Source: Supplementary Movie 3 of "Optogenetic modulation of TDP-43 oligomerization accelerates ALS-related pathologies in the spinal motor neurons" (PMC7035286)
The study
The authors build a version of TDP-43, an RNA-binding protein linked to ALS, that carries a light-responsive module, and test in living transparent zebrafish what blue light does to the protein and to the cells that express it.

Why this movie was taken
It is part of the first characterisation of the fusion protein, in skeletal muscle cells, chosen for their relatively large nucleus and cytoplasm. Fish are Tg[SAGFF73A] Tg[UAS:opTDP-43z], agarose-embedded and alive. opTDP-43z is zebrafish TDP-43 (tardbp) between the red fluorescent protein mRFP1 and CRY2olig, a plant cryptochrome variant known to self-associate in blue light. The single greyscale panel should be the mRFP1 signal, so brighter means more fusion protein. Blue light (473 nm) is delivered by confocal laser scanning from 28 hours post-fertilisation, for 3.5 h. The printed clock runs from 0 to 210 min. A blue dot at upper right probably marks illumination, as in another movie of the paper. No scale bar is visible in the frames seen; the frame interval is not stated.

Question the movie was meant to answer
Does the distribution or brightness of opTDP-43z in muscle cells change during blue light, and if so, where and when?

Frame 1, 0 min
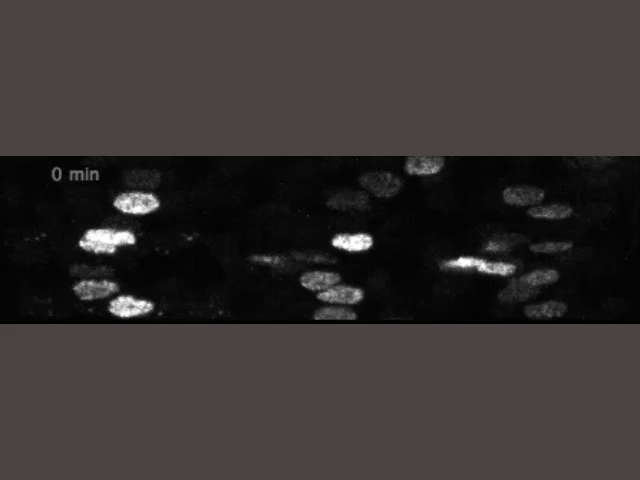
Embryonic skeletal muscle cells, just over a day old, are holding opTDP-43z almost entirely in their nuclei, where TDP-43 normally does most of its work. TDP-43 binds RNA and regulates splicing; it is imported through a nuclear localisation signal but can shuttle to the cytoplasm, and its disordered C-terminal region favours condensation. In ALS, it is often lost from the nucleus and deposited in cytoplasmic aggregates. Here CRY2olig adds a light-controlled association step, so blue light tests whether bringing the molecules together is enough to cluster them, and whether their balance between nucleus and cytoplasm shifts.

At the start, mRFP1 fills oval nuclei lying in three groups along the trunk, probably one per muscle segment, while the cytoplasm of the long fibres is nearly dark. The nucleoplasm is finely mottled with dimmer patches, perhaps nucleoli or dense chromatin, and no large discrete nuclear foci stand out, though near-saturation could hide them in the brightest nuclei. Nuclei differ widely in brightness, probably from uneven Gal4-UAS expression and depth. Faint specks lie in two fibres of the first group, on both sides of its bright pair and its lower bright nucleus, and hardly anywhere else. That link to strong expressers makes a little cytoplasmic fusion protein, already in specks before light, likelier than autofluorescence, but does not prove it. The baseline is therefore overwhelmingly nuclear, with a trace outside.

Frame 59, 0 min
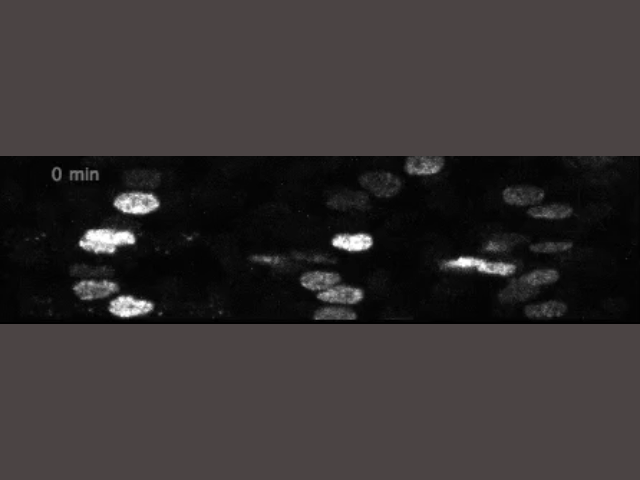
The muscle cells show no change: opTDP-43z remains in the same nuclei, with the same fine mottling and the same nearly dark cytoplasm. The clock still reads 0 min and even the faint specks outside the nuclei keep their positions, so this is probably one starting image held on screen rather than new recording. It therefore confirms the baseline but says nothing about how stable the protein is, how fast it shuttles, or whether it responds to light. No illumination mark has appeared, and CRY2olig clustering, which in other cells begins within seconds to minutes of blue light, has not been put to the test here.

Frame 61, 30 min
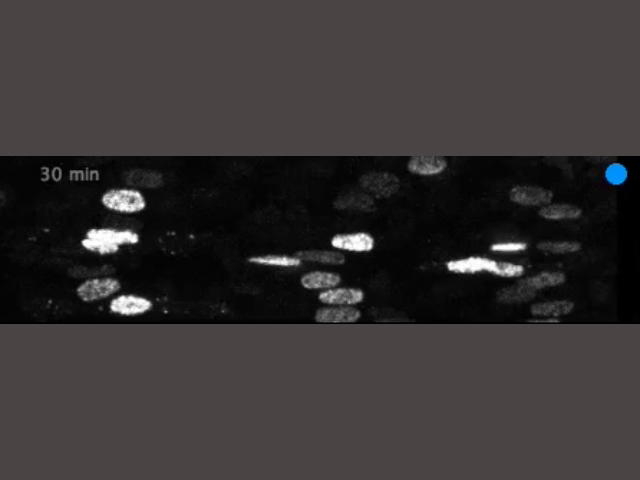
Half an hour into blue light, opTDP-43z is still overwhelmingly nuclear: most nuclei keep similar brightness and fine mottling, and the fibre cytoplasm stays almost dark. CRY2olig should already be light-activated, since in other cells it associates within minutes. Any assemblies here are therefore probably too small to resolve, or hidden in the granular nucleoplasm, and there is no sign of bulk export.

A few nuclei do brighten. A blurred, faint nucleus in one segment is now a sharp, intense sliver, a thin one in the neighbouring segment is similarly crisper, and a bright adjoining pair looks fuller. Because their outlines sharpen while nearby nuclei barely change, these nuclei have probably moved into the imaged depth as the trunk shifted or grew; new synthesis or local concentration is less likely.

The specks outside nuclei persist, with faint ones perhaps appearing beside the bright pair. Since similar specks preceded the light, they are not yet evidence of light-induced cytoplasmic clusters.

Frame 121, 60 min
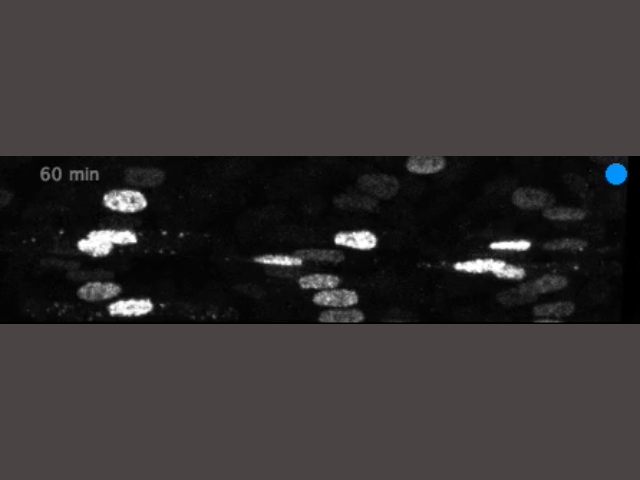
The muscle cells still hold most opTDP-43z in their nuclei, but a small cytoplasmic pool is probably starting to gather into puncta. Specks near the bright nuclei of the first segment are somewhat clearer and more numerous, and a short row now stands out beside the bright pair in the third, where there was only a faint hint at 30 min. They lie in lines along the fibre axis, level with the brightest nuclei, as expected if the strongest expressers have enough cytoplasmic protein for CRY2olig to cluster. The alternatives are autofluorescent granules, which the pre-light specks leave open, or a small focal shift.

The nuclei show no clear loss to match. The brightest stay near saturation, which could hide a modest fall, and one shows more distinct dark pockets. Several dim nuclei look slightly fainter and smoother, which bleaching or depth could explain as easily as export.

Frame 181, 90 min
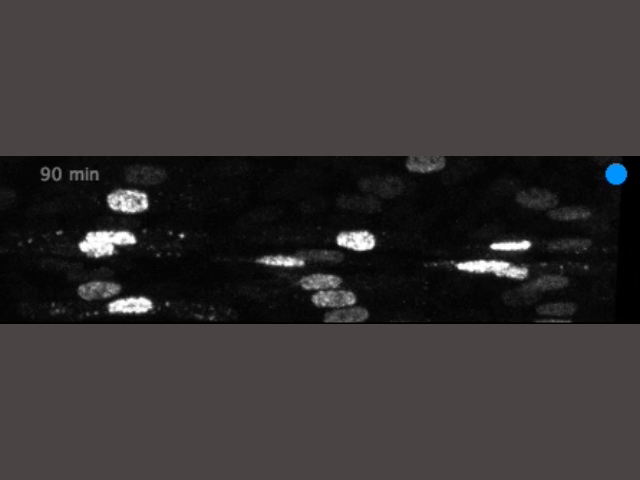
OpTDP-43z stays mainly nuclear, but the muscle cells keep adding to its small cytoplasmic pool, and more fibres now take part. Faint puncta appear on both sides of the middle segment's bright oval nucleus, and the fibres around the first segment's bright pair gain small ones. Counted over the same fibre regions, detectable puncta rise by about half this half hour if the faintest are included, and by a quarter among clearer ones. Beside the bright pair, one existing punctum stays in place and becomes about 60% more intense against its surroundings. A cluster that grows where it sits suggests slow-moving protein assembly, perhaps hemmed in by myofibrils; autofluorescent granules would not be expected to brighten this way.

The first segment's upper bright nucleus also changes: its few distinct dark pockets give way to a finer, grainier mesh. CRY2olig may be gathering protein into small nucleoplasmic clusters, but the nucleus also looks shorter and rounder, so a different optical slice is possible.

Several dim nuclei fade, most obviously one beneath the thin nucleus of the middle segment, while bright neighbours hold. Tissue shift or bleaching explains this at least as well as export, since the signal added beside the dim nuclei is slight.

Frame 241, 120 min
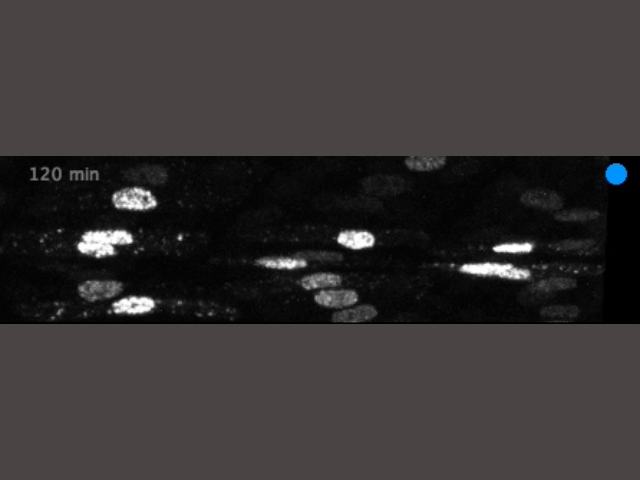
The muscle cells are carrying opTDP-43z puncta in still more of their fibres, while most of the protein stays nuclear. Specks thicken in the fibre beside the bright oval nucleus of the middle segment, which had only faint ones half an hour ago, and new ones appear around the upper bright nucleus of the first segment and in fibres beyond the middle segment's lower nuclei. The existing rows also look fuller in places, and a faint haze between puncta outlines the fibres while dark gaps beside them stay dark. Appearance beside several bright nuclei favours a growing, clustering cytoplasmic pool over autofluorescent granules. Its source could be export, or newly made protein trapped by CRY2olig before import. Tissue drift may still contribute: some puncta right of the first segment's bright pair rearrange, though the brightest persists.

The near-saturated nuclei show no matching loss, though saturation could hide one. The upper nucleus, less saturated, is longer again and darker pockets have returned, yet its fine grain has not smoothed out and its dark patches are deeper than at 60 min. Its graininess is therefore not simply set by its shape; nuclear clustering remains possible, as does a different slice.

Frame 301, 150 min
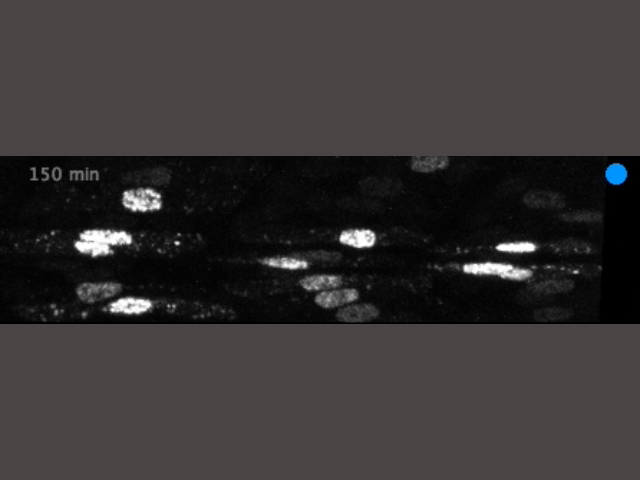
The muscle cells continue to build up a modest clustered cytoplasmic pool of opTDP-43z while keeping most of it in the nucleus. The main change is that puncta brighten: the most intense class nearly doubles in number, while the total rises only slightly. Beside the first segment's bright pair, the fibre holds more small puncta around the one persistent bright cluster, which brightens again. In the fibre below, puncta spread along its tapering length, and specks beside the upper bright nucleus are clearer. Growth at many sites without one dominant aggregate suggests many local assembly sites with limited fusion, probably because protein moves slowly between myofibrils. A low haze also fills the fibres between puncta, either diffuse protein or assemblies too small to resolve.

The near-saturated nuclei show no loss that can be measured. The upper one, less saturated, is again shorter, but it is also slightly dimmer and its grain a little stronger than at 120 min, so its texture is not simply swinging back and forth with its shape. Small nuclear clusters or slight depletion become more plausible, although neighbouring nuclei shift by different amounts, so tissue movement or reshaping may contribute.

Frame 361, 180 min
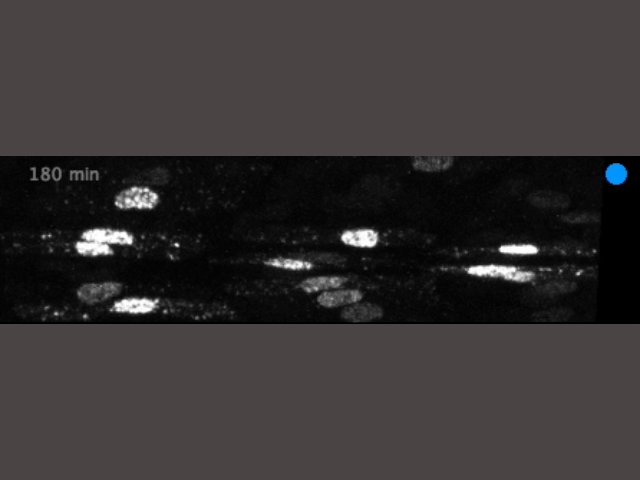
The muscle cells are keeping their cytoplasmic opTDP-43z as scattered puncta, with little net growth this half hour. Faint puncta are slightly more distinct in the fibre beside the middle segment's oval nucleus and along the fibres of the third segment. Beside the first segment's bright pair the smaller ones thin out or rearrange, while the brightest cluster persists without brightening further. This looks like slow turnover or drift through the optical slice around a few stable assemblies, not steady fusion into large inclusions.

The upper bright nucleus lengthens again and is somewhat dimmer, with bright grains standing out from a darker nucleoplasm. Its length has swung back and forth, but its grain has grown stronger step by step since 30 min, whatever its length. That favours nuclear clustering with a modest loss of diffuse protein over a simple change of slice, though slow tilting of the tissue could still contribute; its near-saturated neighbours hold. Several dim nuclei fade further without obvious matching gain in nearby cytoplasm. Bleaching, depth and slow depletion remain unseparated.

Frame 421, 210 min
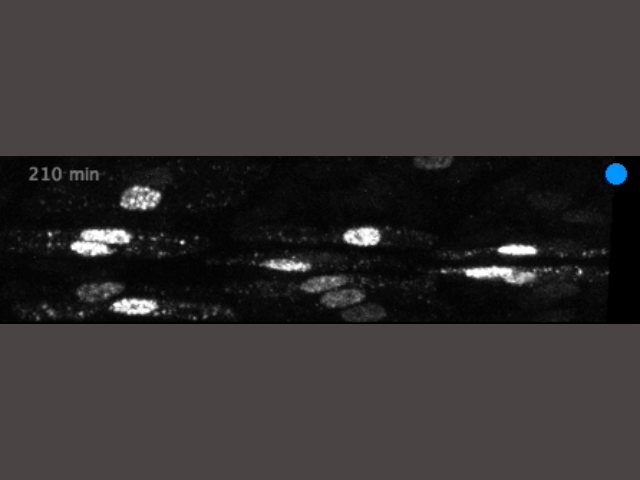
The muscle cells end 3.5 h of blue light with a modest clustered cytoplasmic pool of opTDP-43z and most of the protein still nuclear. Along the thin fibres of the third segment, a short beaded row leading to the lower bright nucleus has brightened. The clearest gain is in the middle segment, where fainter puncta become more distinct beyond the thin and dim nuclei and beside the oval one. In the first segment, the fibre beside the bright pair keeps its scattered puncta, without coalescing into a large inclusion. CRY2olig is probably maintaining many small, poorly mobile assemblies, though no dark control or reversal is shown here.

The first segment's upper nucleus is short and round again, yet keeps bright grains against darker nucleoplasm, and it has lost about a fifth of its brightness since 30 min. Grain and dimming that persist through these shape changes favour nuclear clustering or partial depletion, without excluding depth. In the third segment, one nucleus of the bright pair dims while its partner holds, and the faint nuclei fade further. Those third-segment nuclei have lost well over half their signal since 30 min, against about a third in a moderately bright nucleus of the first, so evenly spread bleaching alone does not explain it; depth may, and export remains unproven.

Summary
TDP-43 is a mainly nuclear RNA-binding protein that shuttles to the cytoplasm. In opTDP-43z, CRY2olig adds light-driven self-association, so blue light should cluster the protein wherever enough is present. At 0 min the muscle cells held it almost entirely in their nuclei, with faint specks in two fibres of the first segment that contain bright nuclei. At 30 min they looked much the same, although some nuclei sharpened, probably by moving into focus. From about 60 min, puncta became more numerous along fibres beside the brightest nuclei. By 90 and 120 min they appeared in more fibres, with a faint haze outlining them; between 120 and 150 min they mainly brightened, and then total number changed little. By 210 min many small puncta lay along several fibres, roughly four times the starting count, with no large inclusion. Some held position and grew brighter while others rearranged, suggesting poorly mobile assemblies, perhaps hemmed in by myofibrils. The near-saturated nuclei stayed bright, one less saturated nucleus became grainier and about a fifth dimmer, and many dim nuclei faded. Most detectable protein remained nuclear.

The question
Yes for distribution, but modestly. A small, punctate cytoplasmic pool grows along the fibres, hinted at by 60 min and clear by 90–120 min. It is most obvious in fibres with bright nuclei. In a later review, the authors say that light-driven relocation to the cytoplasm occurred in spinal motor neurons and Rohon-Beard cells but was almost absent in differentiated myofibres (PMC8012537). The movie fits that if the small pool seen here counts as almost absent. Brightness is less clear. Dim nuclei fade progressively, by 60–70% since 30 min in several of the third segment but by about a third in a moderately bright nucleus of the first. Evenly spread bleaching cannot give such different losses, but depth and real depletion cannot be separated, and near-saturation could hide losses in bright nuclei. Nuclear clustering is plausible in the first segment's upper nucleus, whose grain strengthens step by step through repeated changes of shape; CRY2olig clusters in HeLa nuclei gather at nuclear speckles (PMC5482817), but no speckle marker is shown here. Without a dark control, the movie cannot show that light causes these changes, or that nuclear export supplies the puncta.

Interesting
First, the puncta form rows along the fibre axis, stay small and grow over hours. In another movie of this paper, mRFP1–CRY2olig without TDP-43 is already punctate in motor neurons at the first illuminated time point, 10 min, and mostly disperses after the light goes off. The slow growth in muscle may therefore reflect slow supply of cytoplasmic protein more than slow CRY2olig association, although the cells and the fused protein differ. I am fairly confident of the alignment and the slow growth, but not of the cause. Labelling sarcomeres, bleaching single puncta, and switching the light off would test this.

Second, puncta favour fibres with bright nuclei, while dimmer nuclei fade. Clustering may need a threshold concentration, and weak expressers may lose nuclear protein without visibly collecting it outside. I am moderately sure of the association, since weak puncta are harder to see. Unsaturated volume imaging, with total protein measured per cell and a light-insensitive CRY2 control, would test it.

Third, bright nuclei change shape in different directions: the middle segment's oval one becomes shorter and rounder, the first segment's lower one longer and thinner, and the first segment's merged pair resolves into two bodies. Fibre growth or tissue rotation fits opposite changes better than one common response to the fusion protein. I have low confidence in any of them. A separate nuclear marker in 3D, with unlit and mRFP1–CRY2olig controls, would distinguish them.

